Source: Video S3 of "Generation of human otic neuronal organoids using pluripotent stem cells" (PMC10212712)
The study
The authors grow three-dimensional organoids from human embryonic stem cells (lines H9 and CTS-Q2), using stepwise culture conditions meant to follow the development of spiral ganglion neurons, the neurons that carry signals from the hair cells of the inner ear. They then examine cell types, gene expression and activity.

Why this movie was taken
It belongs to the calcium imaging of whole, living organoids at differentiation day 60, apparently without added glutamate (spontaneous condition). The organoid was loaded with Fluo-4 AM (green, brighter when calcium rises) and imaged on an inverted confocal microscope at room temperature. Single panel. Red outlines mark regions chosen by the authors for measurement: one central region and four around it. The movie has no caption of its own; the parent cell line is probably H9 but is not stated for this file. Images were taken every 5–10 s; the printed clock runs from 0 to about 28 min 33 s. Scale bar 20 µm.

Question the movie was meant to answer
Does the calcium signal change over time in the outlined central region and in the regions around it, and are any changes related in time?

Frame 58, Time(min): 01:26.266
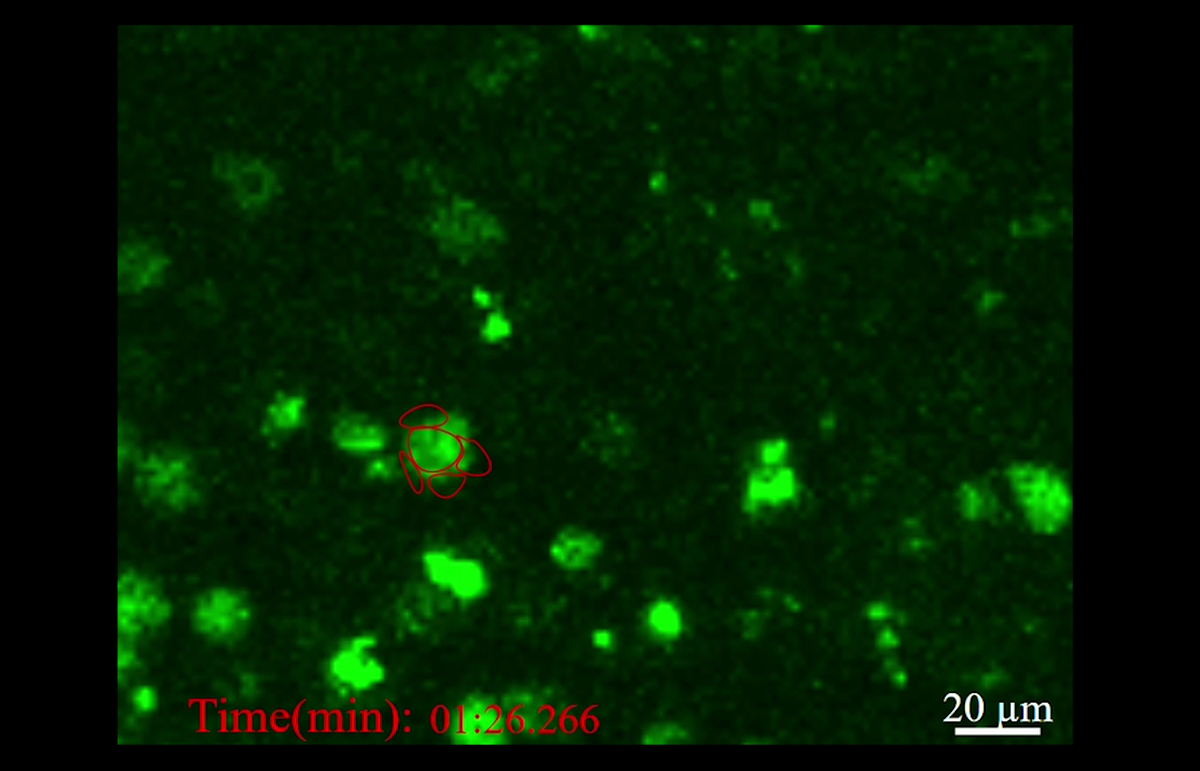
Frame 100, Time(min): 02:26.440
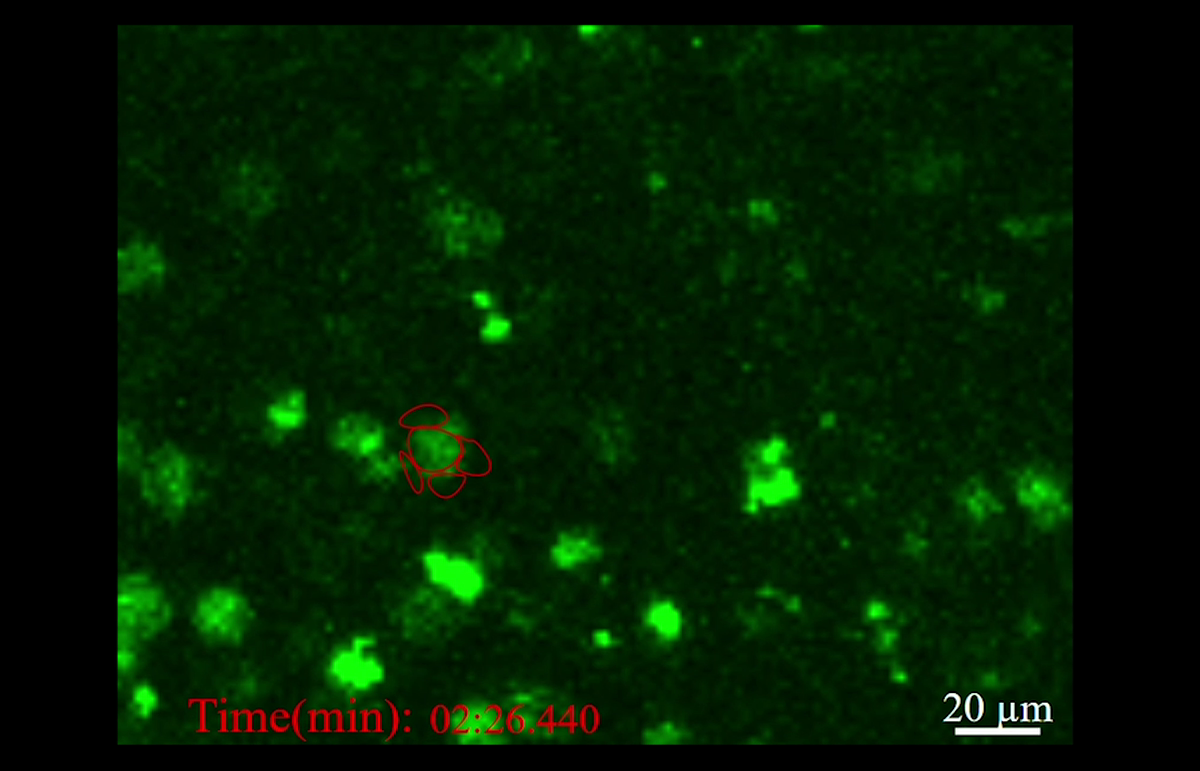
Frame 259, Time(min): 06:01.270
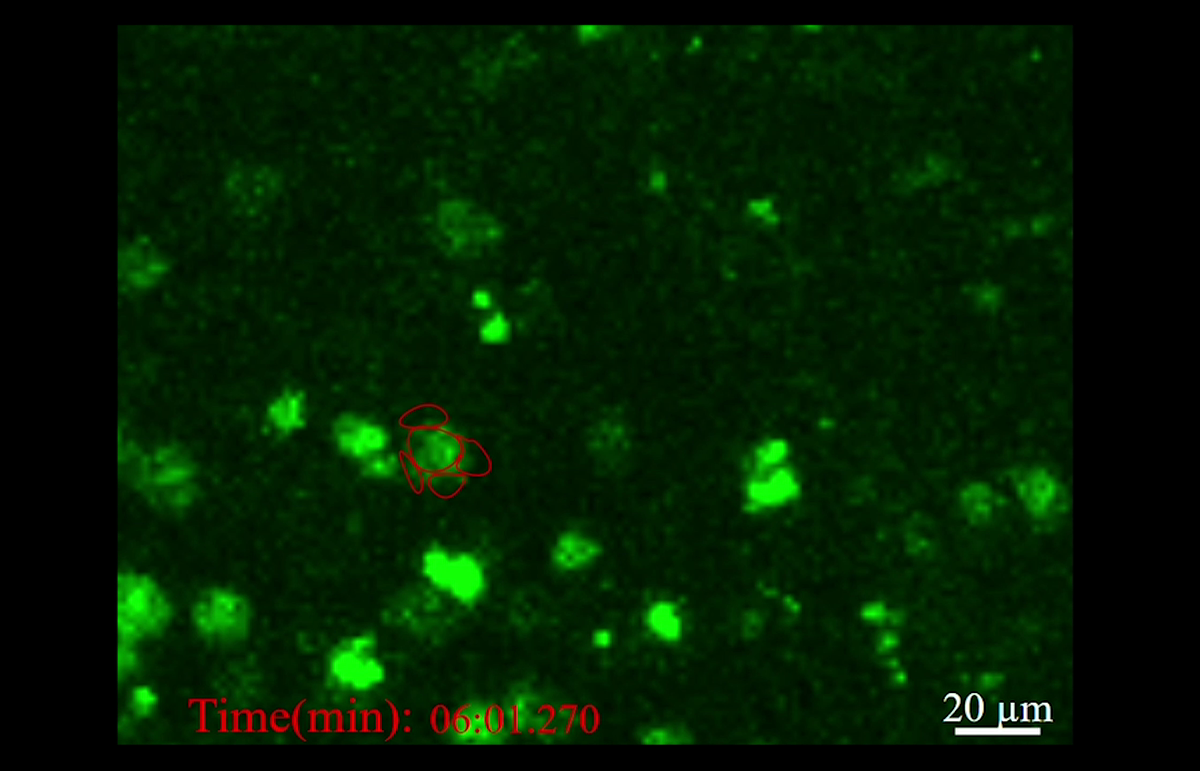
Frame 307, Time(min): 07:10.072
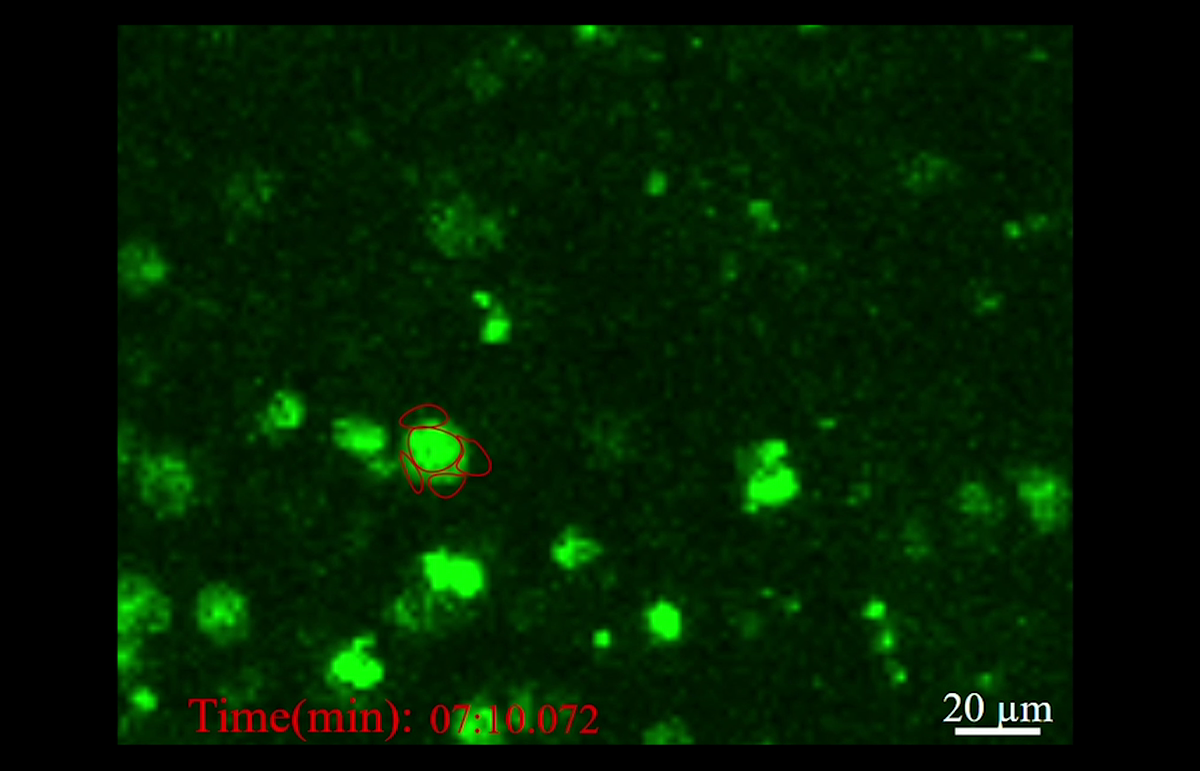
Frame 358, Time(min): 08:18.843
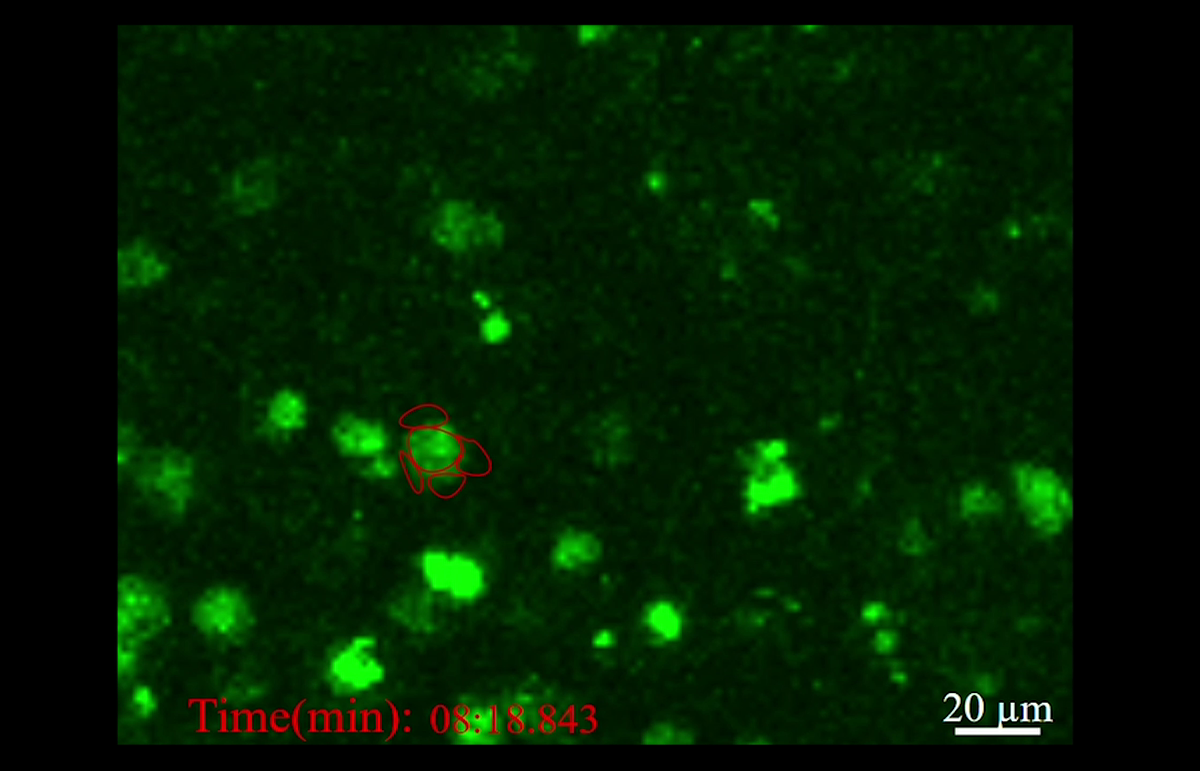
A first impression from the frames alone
Calcium rises in a side lobe one or two samples before the core. Seen in frames, as recorded in the notes: the lobe is above rest while the core is still flat at about 1:17, 13:12, 16:12 and 25:49, and the core follows within about 9–17 s. Established knowledge: calcium can start in a process or be passed by ATP or gap junctions over seconds. Inference: the trigger may arrive from outside the soma and from a different side each time, so the core would integrate local inputs rather than keep its own clock. Events 3, 4, 7 and 8 show no lobe lead, so two ways of starting may coexist. The lag is close to the sampling interval, which limits confidence.

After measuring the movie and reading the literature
Side patches sometimes light up before the central cell
In a lab-grown human inner-ear nerve organoid, 3 of 9 spontaneous calcium flashes began in a small patch beside a central cell about one image (9 seconds) before the cell itself, from a different side each time, although the authors describe signals going from the centre outwards.

The question is which part of a calcium "rosette" moves first. What could not be tested comes first: whether the side lobe causes the core event. That needs faster imaging, blockers or ablation. At 200 distinct images, one every 8.61 s, any finer order is invisible.

The authors write that the core fires to the periphery. The first reader saw side lobes lead in events 1, 5, 6 and 9. At those times a patch beside the core is indeed above rest one sample before the core: z = 18.1, 8.3, 7.1 and 7.8, against core values of 2.2, -0.6, 1.1 and -1.8. In 43 quiet windows of the same rosette the ring maximum was 7.4, so event 1 passes easily and the others narrowly.

Dim lobes have less noise and may simply be detected sooner. I therefore timed lobe and core by the fraction of their own peak. The lead survives in three of nine events (1, 5 and 9: 0.7 to 1.1 samples at 20% of peak) and vanishes in event 6. The reverse order also occurs: three lobes start after the core in event 3, one in event 2 and one in event 9. Order is mixed. In event 1 the leading spot lies outside all the authors' outlines.

The leading spot is later the brightest side in five of nine events; the best of 373 remote sites scored four. That test was designed after seeing the data, and counting by outlines alone was not decisive. Clipping cannot hide an early core rise, since the clipped fraction rounds to zero at each lead sample.

Video S2 gives one clear lead in five core events and two suggestive ones. Its lobes also fire alone, and 9% of quiet windows reach z=7, so support is weak.

What is seen is that the starting side changes among the three leading events. A shared input with unequal delays would look the same, and a process cannot be told from a small neighbouring cell. Membrane blebs, in which calcium is high while they expand, are a live rival: lobes grow outwards in S2 and in S3 event 7, though not in event 9.

Figure S4c plots what appear to be these traces but only aligns peaks. Periphery-to-soma calcium over seconds is known in mouse astrocytes. What is left as new is a small exception, in three of nine events of one rosette, to the source's stated direction.

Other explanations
1. Noise and selection. For: one-sample lead; events 5 and 9 pass the ring null narrowly (7.8 each against 7.4); outline count matched by 14 of 382 remote sites; direction test post hoc. Against: event 1 at 18.1; fractional leads in the same three events. About 15% for all three.
2. Detection bias: dim lobes have lower noise, so a simultaneous rise shows there first. For: it accounts for event 6 (fraction lead +0.03). Against: events 1, 5, 9 keep leads of -0.71, -0.72, -1.09 at 20% of peak. About 10% for those three.
3. Shared drive reaching two neighbouring cells with unequal delay. For: lobes and core can fire apart in S2; order varies between events. Against: nothing decisive. About 40%.
4. Membrane blebbing, with calcium high in the expanding bleb (PMC7817837). For: lobes near background at rest; outer half-maximum grows in S2 (left 40 to 56 px, then back to 50; right 45 to at least 69 px, partly inflated by clipping) and in S3 event 7 (43 to 53 px). Against: in S3 event 9 the edge stays at 48-54 px and in event 6 at 38-41 px after onset. About 20% in S3, higher in S2; no membrane marker.
5. Scan order, drift, frame mixing. Against: the rosette spans about a tenth of frame height, so scan skew under about 1 s (inference); drift at most 0.6 px; leads come from upper and lower sides. Under 3%.
6. Core-to-periphery firing, as the authors state. For: lobes lagging the core in events 2, 3 and 9. Against: cannot be the start of events 1, 5 and 9. It may hold for the later spread.

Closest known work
Nearest: PMC11089000 (opened): in mouse hippocampal astrocytes calcium spreads from distal processes to the soma over several seconds, conditionally. Same order and timescale; differs in identified cells, in vivo imaging and fine delay maps.
PMC10278990 (opened): astrocyte calcium starts in distal processes during mouse locomotion, then reaches the soma.
PMC7817837 (opened): calcium higher in expanding blebs of DLD1 cells; source of the bleb rival.
PMC12866767 (opened): human otic spheroids, Fluo-4, 0.2-3 Hz; no rosette or lobe-lead result in passages read.
PMC10212712 (source, opened): same traces, opposite direction stated.
PMC13237392, PMC6484507 (not opened; search result only): spontaneous calcium in developing cochlear supporting cells.
Left as new: only that a human otic organoid rosette shows this order in 3 of 9 events, against the direction the source states.

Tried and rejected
Event 6 as a firm lead: dropped after the fraction-of-peak test. Event 2: dropped, inside the null. First null rule gave no quiet windows and crashed; relaxed to 43 in a check. Outline-only counting did not separate the rosette from remote sites. The direction-matched test was added afterwards. The bright cell on the left as trigger: it rises 0.2 at the lead sample of event 5, was already raised and falling before event 6 (0.32 to 0.16), and shows no consistent rise before the others. Event 9 fixed-baseline values misled because the core was falling, so the nearer baseline was used. In event 8 the left outline crosses early (-1.5 to -1.0 samples) but the dominant disc late (+1.9); slow rise, no usable onset. Fraction of S2 leads above the null: 1 of 5 only. No core sub-disc exceeds z=3.5 at the lead sample in any event.

